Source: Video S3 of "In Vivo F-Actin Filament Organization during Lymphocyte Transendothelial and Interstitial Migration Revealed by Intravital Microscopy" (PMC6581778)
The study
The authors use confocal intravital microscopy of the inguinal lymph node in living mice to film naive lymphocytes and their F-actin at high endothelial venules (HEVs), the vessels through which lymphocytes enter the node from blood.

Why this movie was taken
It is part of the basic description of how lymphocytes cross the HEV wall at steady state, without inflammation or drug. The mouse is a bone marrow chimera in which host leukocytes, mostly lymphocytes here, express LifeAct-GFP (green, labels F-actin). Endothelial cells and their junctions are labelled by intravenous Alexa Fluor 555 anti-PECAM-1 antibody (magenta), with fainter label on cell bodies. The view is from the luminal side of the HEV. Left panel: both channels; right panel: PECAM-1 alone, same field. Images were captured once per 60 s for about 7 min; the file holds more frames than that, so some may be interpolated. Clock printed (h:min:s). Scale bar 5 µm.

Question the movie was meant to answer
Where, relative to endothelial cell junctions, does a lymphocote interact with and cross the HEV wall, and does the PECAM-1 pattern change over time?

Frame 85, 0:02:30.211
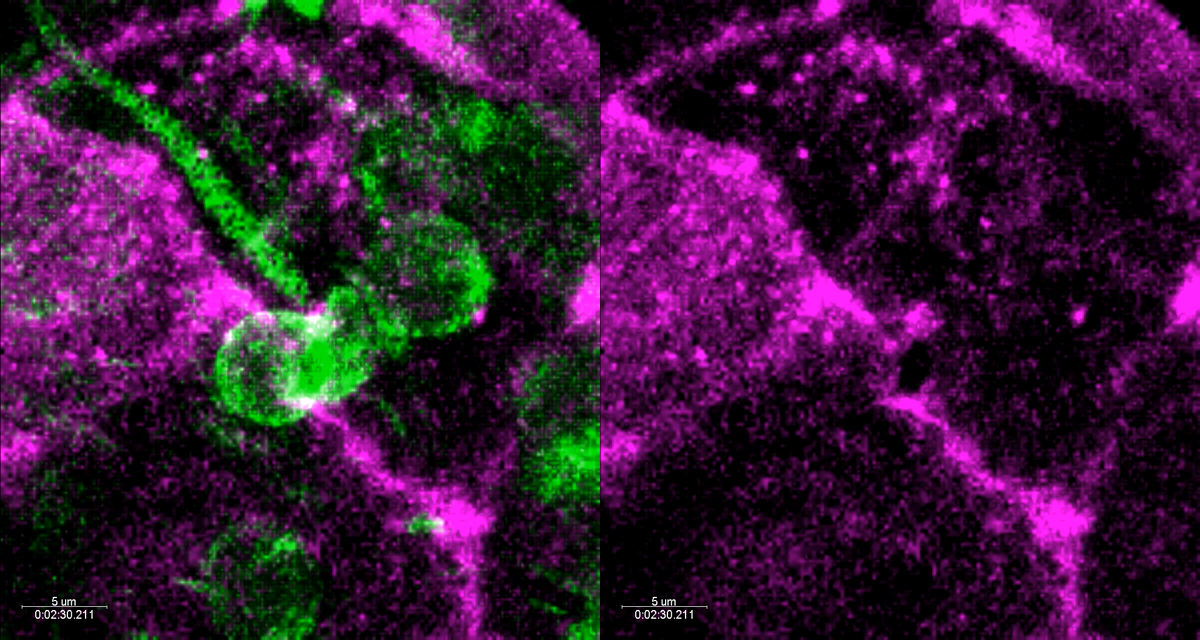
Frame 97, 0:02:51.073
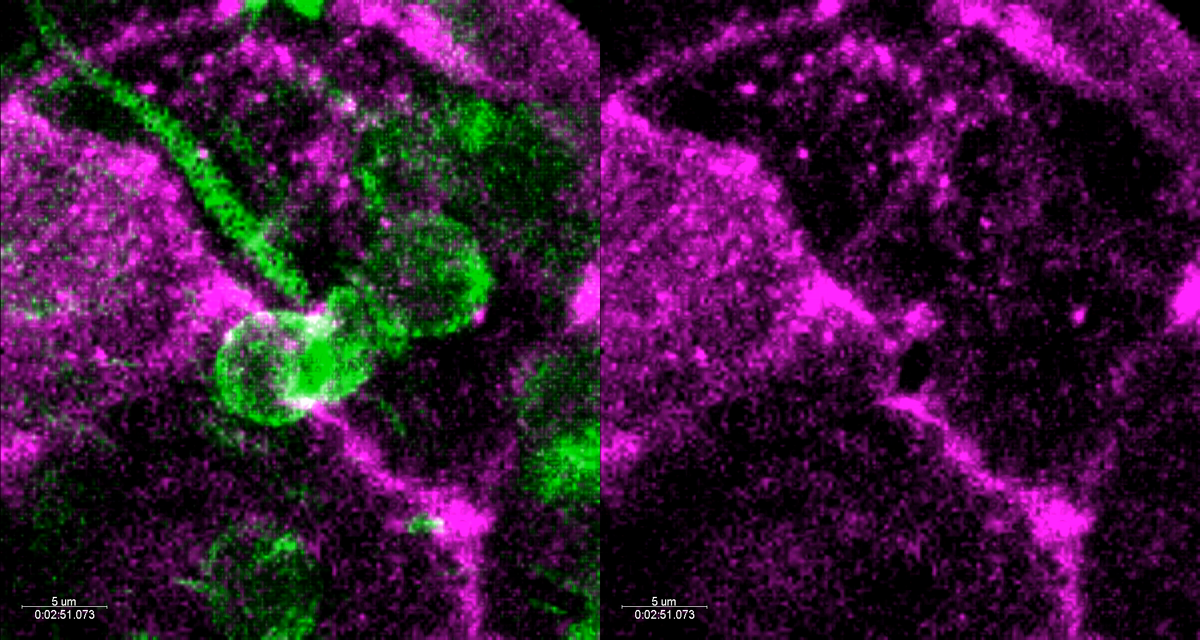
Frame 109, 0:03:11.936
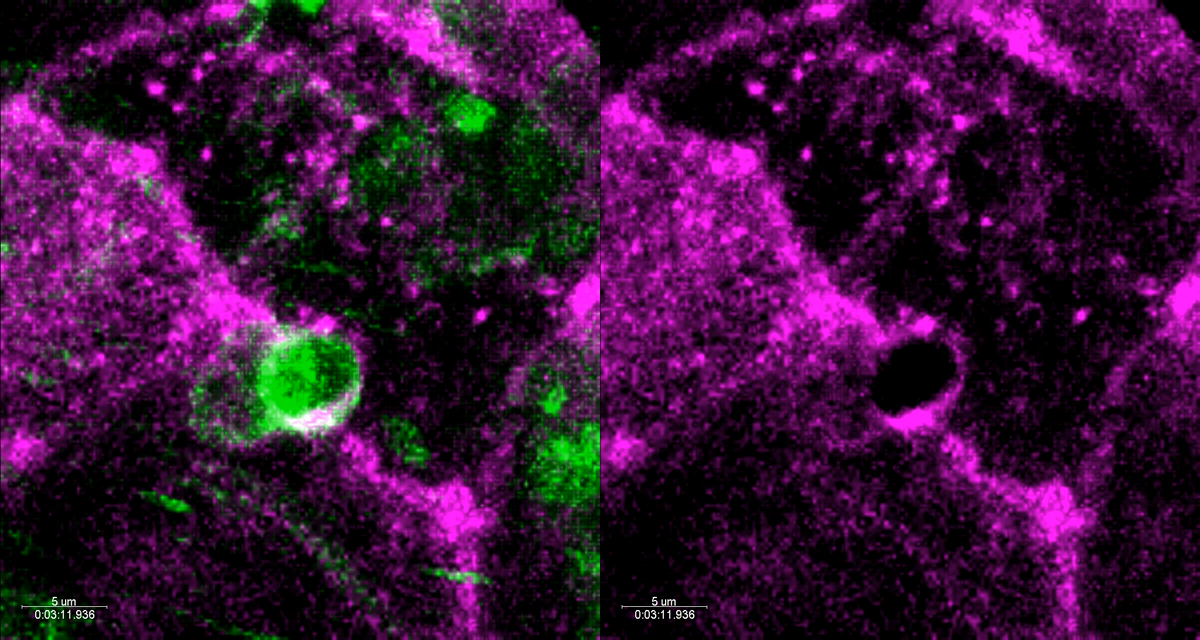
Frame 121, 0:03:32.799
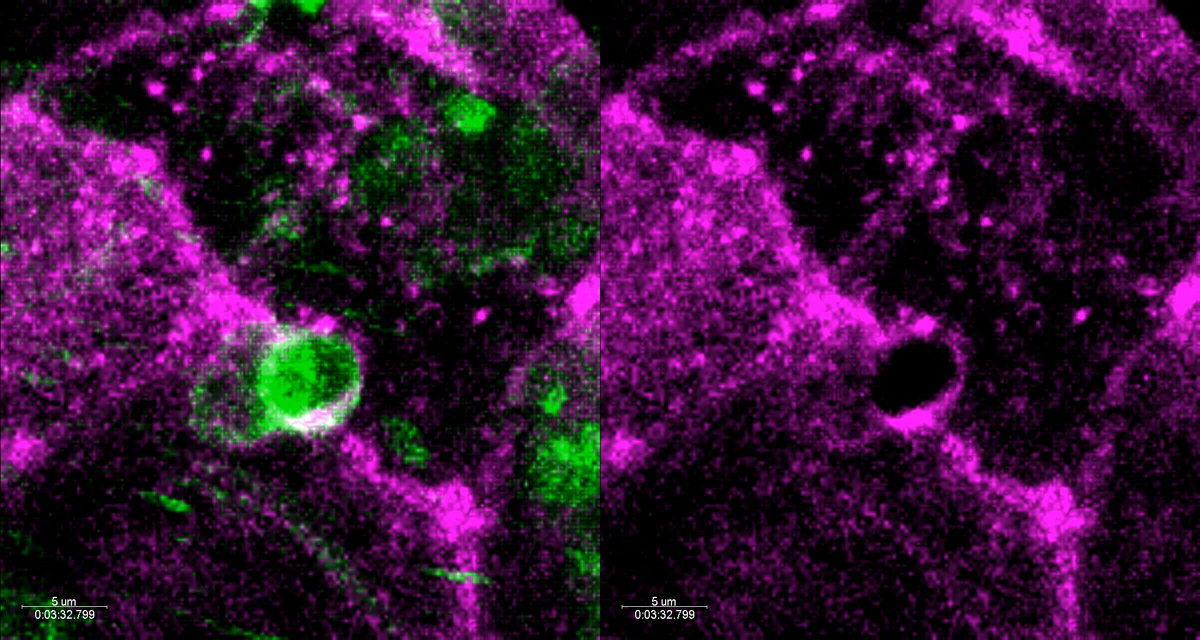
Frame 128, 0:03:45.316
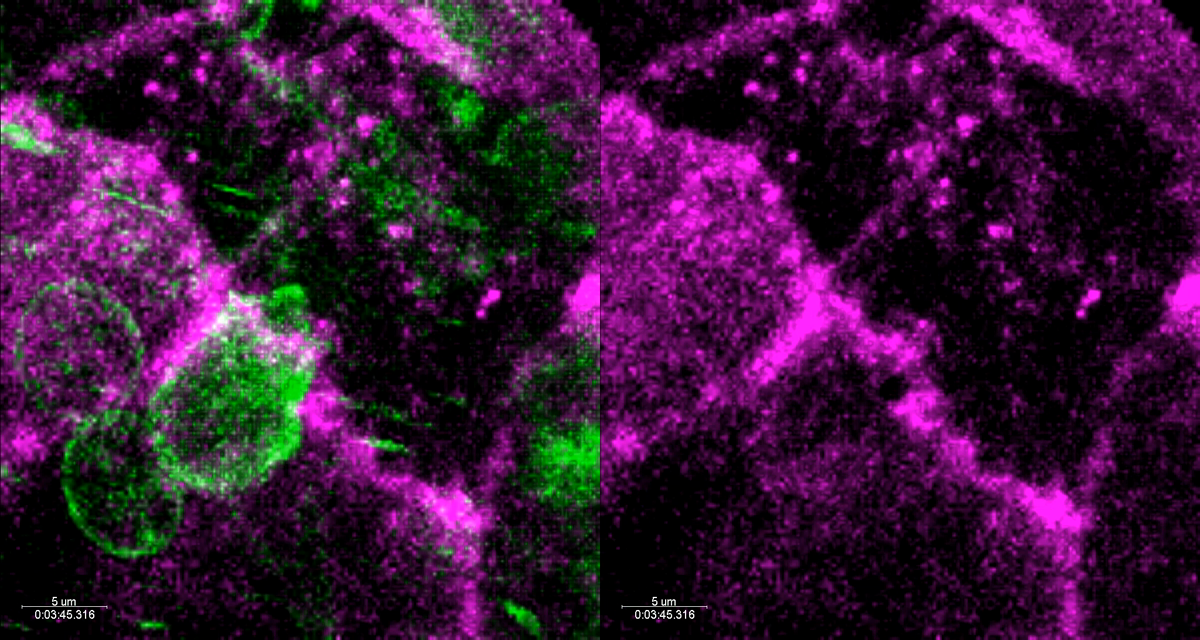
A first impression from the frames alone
A border pore opens, widens and recloses, displacing PECAM-1 mostly into one endothelial cell. Seen: the border is unbroken up to 2:09. An F-actin-filled gap is present at 2:30, about 3 by 5 µm at 3:12, about 1 µm at 3:45 and replaced by a compact PECAM-1 patch at 4:23. The rim is lopsided: a thin arc bulges into the dimmer neighbouring endothelial cell, while the other side stays near the original border line. Inference: one endothelial edge yields more than its partner, as if one cell lifts a flap, and the label is displaced and regathered rather than lost. A pore through that cell's margin beside the junction would give the same lopsided rim, so the asymmetry bears directly on the route question.

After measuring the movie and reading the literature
Vessel-wall exit pore has an incomplete PECAM-1 rim
In one filmed event, a white blood cell opened a hole almost evenly across the border between two lymph-node vessel cells, and the border label ringed most of the hole but left a gap on one side, so the first reader's idea that one cell gave way more than the other is not supported.

Missing tests first. Deciding which endothelial cell yields at the pore needs the z-stack, neighbours in different colours, unsaturated label and more events. None is available here, so mechanism is untested, and everything below is one event.

Lymphocytes leave high endothelial venules between two endothelial cells or through one. This movie is the source paper's example of the first route. It holds 12 real images, well registered.

The pore is real. The border is unbroken in four images; in the next three a zero-signal hole filled by lymphocyte F-actin measures 2.6 x 1.5, 5.1 x 3.1 and 1.3 x 0.9 µm, and is gone at 4:23. The paper reports this.

The claim that it bulges mostly into one cell fails at the widest opening: 56% lies on one side of the earlier border and 44% on the other, with displacements of 3.2 and 2.9 µm. The hole instead moves, from mostly upper-right at 2:30 to wholly lower-left at 3:45.

The rim is uneven, but less than the first reader, or my own first draft, said. At 3:12, 21 of 24 directions carry label of at least 100, including straight lower-left; three on the left do not rise consistently above the cell body. The gap also appears in the rotated view of the same event. At 3:45 the lower-left side again lacks label, around a hole of only 1 µm. My 2:30 scan was off-centre and is set aside.

I favour passage through the border with unevenly labelled edges (about 75%). A pore through the lower-left cell's margin is possible (about 12%), mainly from the 3:45 image and a rough likeness to the transcellular Video S4. S4 also shows an arc around a hollow with no evident GFP cell, so an arc is weak evidence. Label on the lymphocyte itself is not excluded: three of five other GFP cells show no edge rise, two show small ones, and this lymphocyte's other lobe shows a faint one.

"Displaced and regathered" is suggestive only: label in the pore box dips to 70 and overshoots to 114-130, but pixels saturate and another border rises too.

The paper's intensity profile runs along the border, so it does not compare the two endothelial sides. Asymmetric endothelial edges at exit sites are already shown for neutrophils (PMC8437435). What is left is a single measured case in a resting venule, without an independent replicate.

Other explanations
1. Pore through the lower-left cell's margin, junction pushed upper-right (about 12%). For: at 3:45 the void is 0% upper-right, with 84 or more on its border side from 255° through 0 to 165° and body level at 180-240°. S4, called transcellular by the authors, also has an arc on one side. Against: at 3:12 the rim is present in 21 of 24 directions, including the lower-left; at 2:30 the void is 82-85% upper-right. The S4 comparison is rough: my scan centre was off the pore's middle and the arc dips to 73 at 120°. S4 also shows an arc around a dark hollow at frames 205-225 with no evident GFP cell in it (by eye), so an arc alone does not identify a crossing GFP cell.

2. Label on the lymphocyte membrane (about 8%). For: the arc follows the GFP edge; a GFP-negative PECAM-1 ring appears at 6:20 (136 magenta, 21 green); the same lymphocyte's lower-left lobe has a faint rise just outside its edge (56 to 83, then 48-53). Against: of 5 other GFP cells, 3 show no rise at the edge and 2 only small ones (26 to 44; 5-7 to 18-20), whereas the arc reaches 75-115 outside the GFP edge. Not excluded.

3. Tilt or projection alone (about 5%): the edges lie at different depths. S5 shows the gap from another angle, which weakens this.

4. Drift, interpolation or green covering magenta: excluded for the void, which is exactly zero in a separate PECAM-1 panel at 2:30 and 3:12 and 0.1 at 3:45.

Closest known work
PMC6581778 (source, passages read): same event; pore and closure reported, rim not analysed.

PMC8437435 (nearest, passages read): asymmetric PECAM-1-positive junctional membrane protrusions; neutrophils cross beneath the protruding cell. Same theme of unequal endothelial edges at a border exit site. Differs: neutrophils, HUVEC under flow and inflamed cremaster, two-colour endothelium. It demonstrates which cell protrudes; this movie cannot.

PMC11196655 (passages read): routes scored with i.v. anti-PECAM-1; not clearly distinguishable in HEVs of omental milky spots.

PMC2250804 (passages read): endothelial domes over neutrophils.

PMC9715433 (passages read): HEV hot spots; preferred endothelial route said to be unknown.

Left as new: one measured description of an uneven, moving pore in a resting HEV.

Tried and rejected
- My own first wording, a one-sided rim: too strong, since 21 of 24 directions carry label at 3:12.
- Label conservation: untestable, because of saturation and a rise in another border.
- The 2:30 radial scan: centred off the void, not used.
- Raw-panel void segmentation merged the pore with dark cell body; replaced by straightened-border segmentation at three thresholds.
- S1 pores as replicates: a few pixels wide, arrows drawn over them.

